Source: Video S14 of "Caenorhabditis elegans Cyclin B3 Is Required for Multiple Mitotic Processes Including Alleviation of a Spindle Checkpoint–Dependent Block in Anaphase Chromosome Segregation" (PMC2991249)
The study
The authors deplete CYB-3 by feeding worms bacteria that express double-stranded RNA (RNAi), and use live imaging and fixed staining to test what this cyclin does in early embryonic divisions, including how it relates to the spindle assembly checkpoint, which delays chromosome separation until chromosomes are properly attached to the spindle.

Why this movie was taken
It is the control for films of a checkpoint protein in RNAi-treated embryos. It shows a one-cell embryo from a control(RNAi) mother (empty L4440 vector) of strain OD110. Green is GFP::MDF-2, the worm Mad2 checkpoint protein. The strain also carries mCherry::histone H2B to mark chromosomes, but only the GFP channel is shown. Single panel, spinning disk confocal, 60x lens; the methods give 30 s between images and 1 µm z-sections. There are 19 frames, played at 2.5 frames/s. No clock or scale bar is evident in the two frames seen.

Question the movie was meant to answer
Where is GFP::MDF-2 in a control one-cell embryo, and does its distribution change over time?

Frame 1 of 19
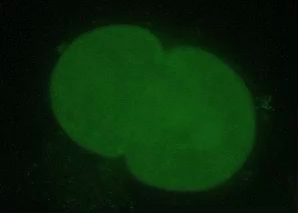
This one-cell *C. elegans* embryo is in prophase, with its actomyosin cortex pinching it into two lobes. The furrow is shallow, the cytoplasm is continuous across it, and no membrane divides the lobes, which fits pseudocleavage, a transient constriction that normally relaxes as the egg and sperm pronuclei meet in the posterior half (PMC2323969). The companion histone film of this same embryo agrees: two adjoining pronuclei lie in one lobe, chromosomes already condensing, and polar bodies sit at the other end, so the pronuclear lobe is posterior.

In the normal first division, the envelopes then break down and microtubules from two centrosomes capture the holocentric chromosomes, whose kinetochores run along their length. MDF-2 (Mad2) is the checkpoint's inhibitor. At unattached kinetochores it is converted to a form that helps block the anaphase-promoting complex, delaying separation. This control therefore asks where MDF-2 goes when attachment should proceed normally, the baseline for CYB-3 depletion.

For now GFP::MDF-2 is spread through the cytoplasm of both lobes, with no kinetochore-like foci. Two faint, neighbouring patches in the posterior lobe match the pronuclei and are only about a tenth richer than the cytoplasm.

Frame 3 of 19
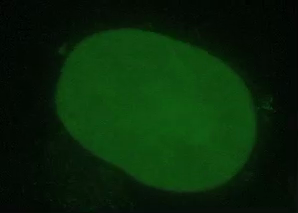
The embryo relaxes its cortical constriction and becomes a single ovoid cell again, as pseudocleavage does, while its paired pronuclei start moving from the posterior half toward the centre. Both sides of the furrow open over about a minute at the stated 30 s interval, leaving only slight flattening. Failed cytokinesis could also regress, but the histone film of this embryo shows two pronuclei with condensing chromosomes and no spindle. The pair shifts forward by about 6% of the cell's length. In other embryos, centrosome-nucleated microtubules carry the joined pronuclei inward and turn them.

Underneath, the anterior actomyosin network is probably losing tension as RHO-1-driven contractility falls late in prophase. In other embryos the furrow likewise relaxes as the pronuclei meet, before they centre and rotate (PMC2323969), so envelope breakdown is probably only minutes away.

GFP::MDF-2 stays broadly spread, with no discrete foci and only a faint pronuclear excess that has not sharpened. Lack of foci is expected while intact envelopes probably still separate the chromosomes from the cytoplasm and no attachment is being tested, so it says nothing yet about checkpoint signalling.

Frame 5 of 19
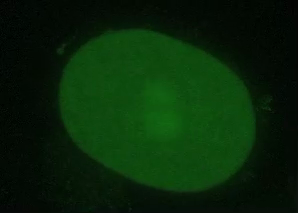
The two pronuclei, already side by side, reach the cell centre and turn together while GFP::MDF-2 becomes clearly richer in or around them than in the cytoplasm. Two neighbouring rounded patches are faint at first and clearer 30 s later, and in the histone film of this embryo each coincides with one set of condensed chromosomes. The excess over cytoplasm rises to about a third, with the larger patch slightly brighter. The pair lies obliquely, its line of centres having swung from about 20° to 54° from the long axis in a minute. In other embryos the joined pronuclei rotate like this so that the spindle can lie along the cell (PMC2323969).

The enrichment could come from nuclear import, or from retention in the nuclear region as the envelopes become permeable. In other embryos worm Mad2 stays diffusely around the chromosomes after envelope breakdown (PMC13104992). Movement into focus probably adds something, because the once-posterior pronucleus also gains chromosome detail. The soft edges, with no clear rim or foci, do not reveal whether the envelopes are intact and give no evidence of kinetochore loading.

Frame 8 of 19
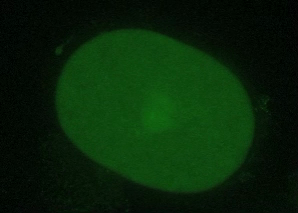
The embryo passes through prometaphase and brings its chromosomes toward one metaphase plate, while the two MDF-2-rich pronuclear regions give way to one compact mitotic region. GFP::MDF-2 is richest about 30 s into the interval, peaking roughly half above the cytoplasm, when the patches abut as one elongated domain with the larger partner still brighter. The same embryo's histone film then shows two sets of condensed chromosomes, next a congressing tangle, and a single compact bar by the last frame. Meanwhile the MDF-2 domain shortens into one slightly angular patch and its contrast falls.

Envelope opening as microtubules invade would explain the shrinkage: protein mixes with the cytoplasm, while some stays around the chromosomes. In other zygotes permeabilization comes about 160 s before anaphase and the pronuclear area then shrinks, while envelope components persist into early anaphase (PMC8956289). A confined or retained soluble pool is therefore plausible.

MDF-2 forms no resolvable line or foci on the chromosomes. At the forming plate it is barely richer on chromatin than just beside it. Strong, lasting kinetochore accumulation is therefore not evident, though weak or brief binding could be hidden in the diffuse pool.

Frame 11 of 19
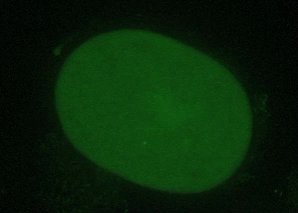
The embryo completes metaphase and begins anaphase while the spindle region loses most of its extra MDF-2. In the histone film of this embryo the plate is compact for the first minute, and in the last frame two parallel chromosome sets stand about 9% of the cell's length apart, so separation began within the final 30 s. Over the same 90 s the MDF-2 patch drops sharply, from about 38% to 24% above cytoplasm in the first 30 s, then fades to a broad haze. The surrounding cytoplasm stays equally bright, so bleaching does not explain the loss. Soluble MDF-2 probably mixes with the cytoplasm as envelope remnants open.

The haze also shifts toward the posterior, and the metaphase plate moves with it from about 54% to 62% of the way from the anterior pole. In other one-cell embryos, stronger posterior cortical dynein pulling displaces the spindle.

MDF-2 is no more than a few per cent richer on the chromosomes than beside them, as expected if kinetochores attach promptly, although checkpoint silencing cannot be read directly from this. One small punctum persists well away from the chromosomes, so it is probably an aggregate or vesicle. No cleavage furrow has formed.

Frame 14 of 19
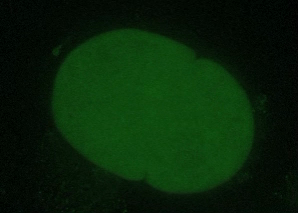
The embryo is in late anaphase and begins cytokinesis, with its two chromosome sets drawing apart, so checkpoint inhibition has ended. In the histone film of this embryo the sets move from about 9% to 19% of the cell's length apart, the posterior set travelling toward its pole while the anterior set ends near mid-length. After only slight flattening for the first 30 s, the cortex folds in sharply on both sides within the next 30 s, then deepens little. Unlike pseudocleavage, this furrow follows loss of the nuclear MDF-2 pool and lies midway between separated chromosomes. In other embryos, falling CDK-1 activity lets spindle signals activate RHO-1 at the equator, assembling an actomyosin ring; furrowing begins a minute or two after anaphase onset.

The off-centre furrow, about 59% of the way from the anterior pole, marks out a larger and a smaller lobe, the future anterior AB and posterior P1, in keeping with the earlier posterior shift of the spindle region.

GFP::MDF-2 is now almost uniform, with no chromosome-like accumulation. The haze fades out, and a very faint central richness in the larger lobe lies beside the chromosomes rather than on them, so it is not nuclear reassembly.

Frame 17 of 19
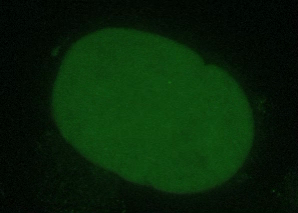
The embryo is still in cytokinesis, and its separated chromosomes are decondensing into two daughter nuclei. In the histone film of this embryo the compact bars become rounded, paler nuclei and move from about 19% to 26% of the cell's length apart, mainly because the posterior one advances into the presumptive P1 half. The furrow edges creep the same way, and one cleft becomes shallower in the last 30 s. The division could be failing, but a control embryo more likely has ingressing membranes pressed tightly together, leaving little of the furrow visible in cytoplasmic GFP. No partition is resolved, so completion remains unproven.

The larger lobe's cortex flattens and becomes angular, most clearly after about a minute, then partly rounds. The sharp corner at one minute coincides with a polar body marked by histone, which slides along the anterior surface, so the body probably indents a cortex that is itself moving. In other embryos, compression induces rotational cortical flow during cytokinesis (PMC6803361).

GFP::MDF-2 stays nearly uniform across both lobes, and neither new nucleus stands out convincingly from the mottled cytoplasm, so import has not clearly resumed. One new punctum appears only in the last frame and cannot be assigned to a kinetochore.

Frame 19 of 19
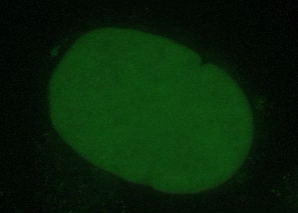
The embryo ends the movie in late cytokinesis, with membrane now reaching inward between presumptive AB and P1. One cleft sharpens again over this minute. The opposite notch stays shallow in outline, but a thin GFP-poor seam extends from it into the cell, clearest at the end and reaching about a fifth of the way across. That is what closely apposed ingressing membranes should look like, and it argues against a failed division. The seam does not span the cell, so completion remains unproven. The AB lobe pushes slightly outward at its pole, probably as cortical tension and cytoplasmic pressure redistribute against the eggshell.

The histone film shows one round nucleus in each half, still moving apart. GFP::MDF-2 remains nearly uniform. A patch over the posterior nucleus is about 4% richer than its surroundings in the last two frames, barely above the mottling, so renewed import is only a possibility. The punctum persists for 30 s, slightly displaced, then disappears, so it was probably a small mobile particle leaving focus.

Across this control division, MDF-2 is enriched in the pronuclear region, then disperses before furrowing, without resolved kinetochore accumulation. This fits prompt attachment, though brief or weak binding could be missed.

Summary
The one-cell embryo carries out its first mitosis while MDF-2, a diffusible checkpoint inhibitor, stays available to respond to unattached kinetochores. Times assume 30 s per frame; chromosome stages come from the histone film of this same embryo. At 0 min the cortex holds a shallow pseudocleavage constriction, which relaxes over about a minute, while the pronuclei already adjoin in the posterior half with condensing chromosomes. By 2 min (frame 5) they have centred and partly rotated, and GFP::MDF-2 is clearly richer over both. Enrichment peaks at 2.5 min, about half above cytoplasm, then contracts and fades as chromosomes congress into a plate by 3.5 min, probably as envelopes open and soluble protein mixes. The plate shifts posteriorly, and anaphase begins between 4.5 and 5 min, when only a haze remains. The furrow appears by 6 min, midway between the separating chromosomes, and marks out unequal AB and P1 lobes. By 9 min two daughter nuclei have formed and a thin seam enters from one cleft, but complete partition is not shown.

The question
GFP::MDF-2 fills the cytoplasm throughout, and its distribution changes. It becomes enriched in or around the pronuclei (rising from frame 4, peak at frame 6), contracts into one region (frames 7–8), fades to a haze around the metaphase and early anaphase chromosomes (frames 9–11), and is nearly uniform during cytokinesis (frames 13–19). No chromosome-like line or cluster appears: at metaphase it is no more than a few per cent richer on chromatin than beside it. In the paper's cyb-3(RNAi) film the same marker forms a bright chromosome-like bar about twice the cytoplasmic level, so strong loading would have been visible here. Weak or brief kinetochore binding could still be missed, and spindle and envelope pools cannot be separated. Absence of strong accumulation fits prompt attachment, but does not measure checkpoint activity.

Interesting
1. The two pronuclei differ slightly in MDF-2. They are equal at first, but by frames 5–7 the one that began nearer the posterior, probably the paternal one, is brighter. In other zygotes the male pronucleus becomes permeable first (PMC8956289), so timing of entry or retention could differ; it also comes into better focus then. Confidence is low. Integrating GFP through full z-stacks, with parental origin marked, would test this.

2. A haze outlasts most of the nuclear enrichment and moves posteriorly with the plate into early anaphase. A spindle matrix, around which worm checkpoint proteins are known to linger (PMC13104992), or envelope remnants may retain MDF-2. Confidence is moderate for retention, low for mechanism. Imaging with tubulin and envelope markers, plus FRAP and an inert GFP of similar size, would separate binding from trapping.

3. The cytokinetic furrow forms closer to the posterior (about 59% of the length from the anterior pole) than the pseudocleavage furrow did (about 44%), and midway between the separated chromosomes, so the cortex probably takes its position from different cues, polarity first and the spindle later. I am fairly sure of the difference in this embryo. Displacing the spindle while imaging myosin and PAR proteins would test it.

